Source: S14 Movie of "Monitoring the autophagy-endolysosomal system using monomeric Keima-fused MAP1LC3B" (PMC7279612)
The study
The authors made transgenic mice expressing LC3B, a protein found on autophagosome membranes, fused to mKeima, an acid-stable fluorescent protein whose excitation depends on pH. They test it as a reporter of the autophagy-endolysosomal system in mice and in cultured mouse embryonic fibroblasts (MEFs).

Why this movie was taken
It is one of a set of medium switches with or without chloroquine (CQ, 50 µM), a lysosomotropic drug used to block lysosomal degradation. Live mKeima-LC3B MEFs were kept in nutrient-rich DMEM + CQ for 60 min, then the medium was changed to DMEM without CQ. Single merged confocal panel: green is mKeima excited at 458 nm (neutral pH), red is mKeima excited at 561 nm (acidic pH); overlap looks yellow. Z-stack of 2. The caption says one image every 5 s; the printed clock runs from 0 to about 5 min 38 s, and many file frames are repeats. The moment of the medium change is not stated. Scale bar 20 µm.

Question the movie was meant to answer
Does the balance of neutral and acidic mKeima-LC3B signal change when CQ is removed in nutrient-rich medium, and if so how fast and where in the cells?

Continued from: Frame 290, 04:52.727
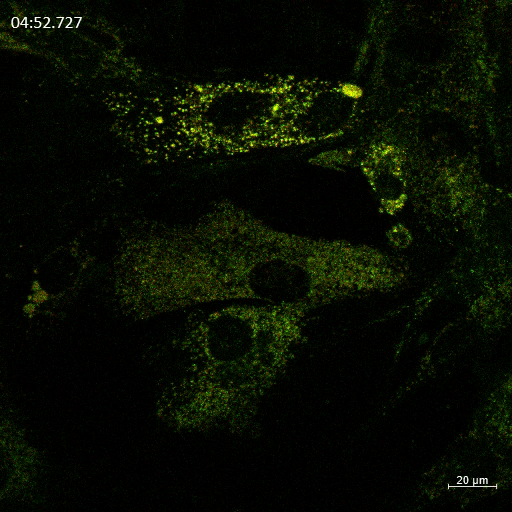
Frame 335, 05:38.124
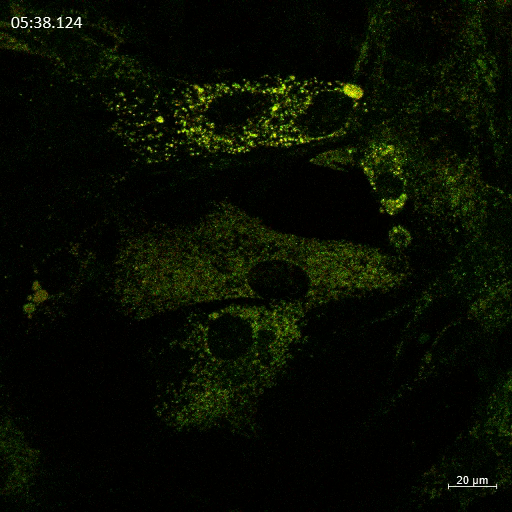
The crowded cell reaches the end of the recording with its autophagic compartments only slightly shifted. Its perinuclear puncta have levelled off over the last 45 s, about a quarter more acidic-excited relative to neutral than at clock zero, and still look neutral or overlapping. The outer flank puncta and oval body end similarly raised. The diffuse cell's cytoplasmic mKeima-LC3B, behind a sharp nuclear outline, has shifted by about 30%, so the change is general rather than lysosomal. If the disturbance near one minute was the medium change, about four and a half minutes without chloroquine produced this small shift and no purely acidic population. Trapped drug may still buffer some lumens, while unfused autophagosomes would stay neutral; slower recovery after the movie remains possible.

Vesicle positions still change: the line of puncta below the oval body breaks up, leaving a short cluster against it and two distinct puncta to one side. Traffic therefore appears to continue with little restored acidity, although individual vesicles cannot be traced securely.

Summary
LC3B marks autophagosomes, and its mKeima tag reports whether their contents have entered acidic lysosomes. Chloroquine accumulates in those lumens and buffers them, so recovery after washout requires drug to escape and V-ATPase to pump. For the first 50 s the crowded cell was full of neutral or overlapping puncta, the large neighbour kept its reporter diffuse, and the balance was flat everywhere. From 0:55 signals faded and returned in 5 s steps, sometimes partway through a single scan. The companion recordings of medium changes show similar disturbances, including DMEM to DMEM, so this is probably the switch.

The acidic-to-neutral ratio first dipped by about a tenth, then rose above its starting value by 1:25 and crept upward until past four minutes. By 5:38 it was up about 26% in the crowded cell's puncta and about 30% in the oval body. The diffuse cytoplasm rose about as much. No purely acidic population appeared, and vesicles kept moving throughout.

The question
The balance does change, but modestly and in every cell, including diffuse reporter. In the crowded cell's puncta acidic-excited signal rose by about a fifth with neutral signal nearly unchanged; in the diffuse cell acidic signal rose and neutral fell. Bleaching alone would not raise the acidic signal. The companion DMEM-to-DMEM movie ended only about 5% up, and the change from DMEM + CQ to EBSS + CQ, which kept the drug, showed no lasting rise, so the shift probably reflects chloroquine removal at least partly. Because cytoplasm and puncta move together, a fall in cytosolic pH or many small unresolved vesicles could contribute; lysosomal re-acidification alone is not shown. Residual focus differences are also possible.

About half the puncta's rise was present by 1:35, roughly half a minute after the probable switch; the rest took about three minutes. Values from 1:05 to 1:35 are less reliable because focus was changing. In the companion change from DMEM + CQ to EBSS, the ratio more than doubled within about a minute, so the slow, partial response here is not a limit of the sensor. Local ratios of the raw channels and a DMEM + CQ sham change are needed.

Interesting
Recovery differed greatly with the new medium: starvation medium gave a fast, large acidic shift, even in a diffuse cell, whereas nutrient-rich medium gave a small one. Starvation signalling might activate V-ATPase, or the two media might differ in pH buffering. A separate cytosolic pH probe, and EBSS matched to DMEM in pH and bicarbonate, would separate these.

The crowded cell was full of puncta while its large neighbour stayed diffuse, yet both ratios rose by a similar fraction. They may differ in autophagic flux, reporter level or drug uptake. The difference is clear, its cause is not; endogenous LC3 and LAMP1 staining would test it.

The oval body moved about 4 µm away from the crowded cell's main nucleus between 0:00 and 5:38, in steps too small to stand out individually, and tilted by about 10°. It could be a cytoplasmic swelling carried by the cell edge, or a large vacuole. I am confident of the displacement, less so of its identity.

A rounded dark area beside that body, ringed by puncta, is about 20 µm across, comparable to a nucleus. Its faint diffuse reporter is brighter than in the cells' clear nuclei and close to that of the neighbouring thin cell. It may be a second nucleus covered by that cell, a vacuole or a thin region; DNA and membrane dyes would decide.

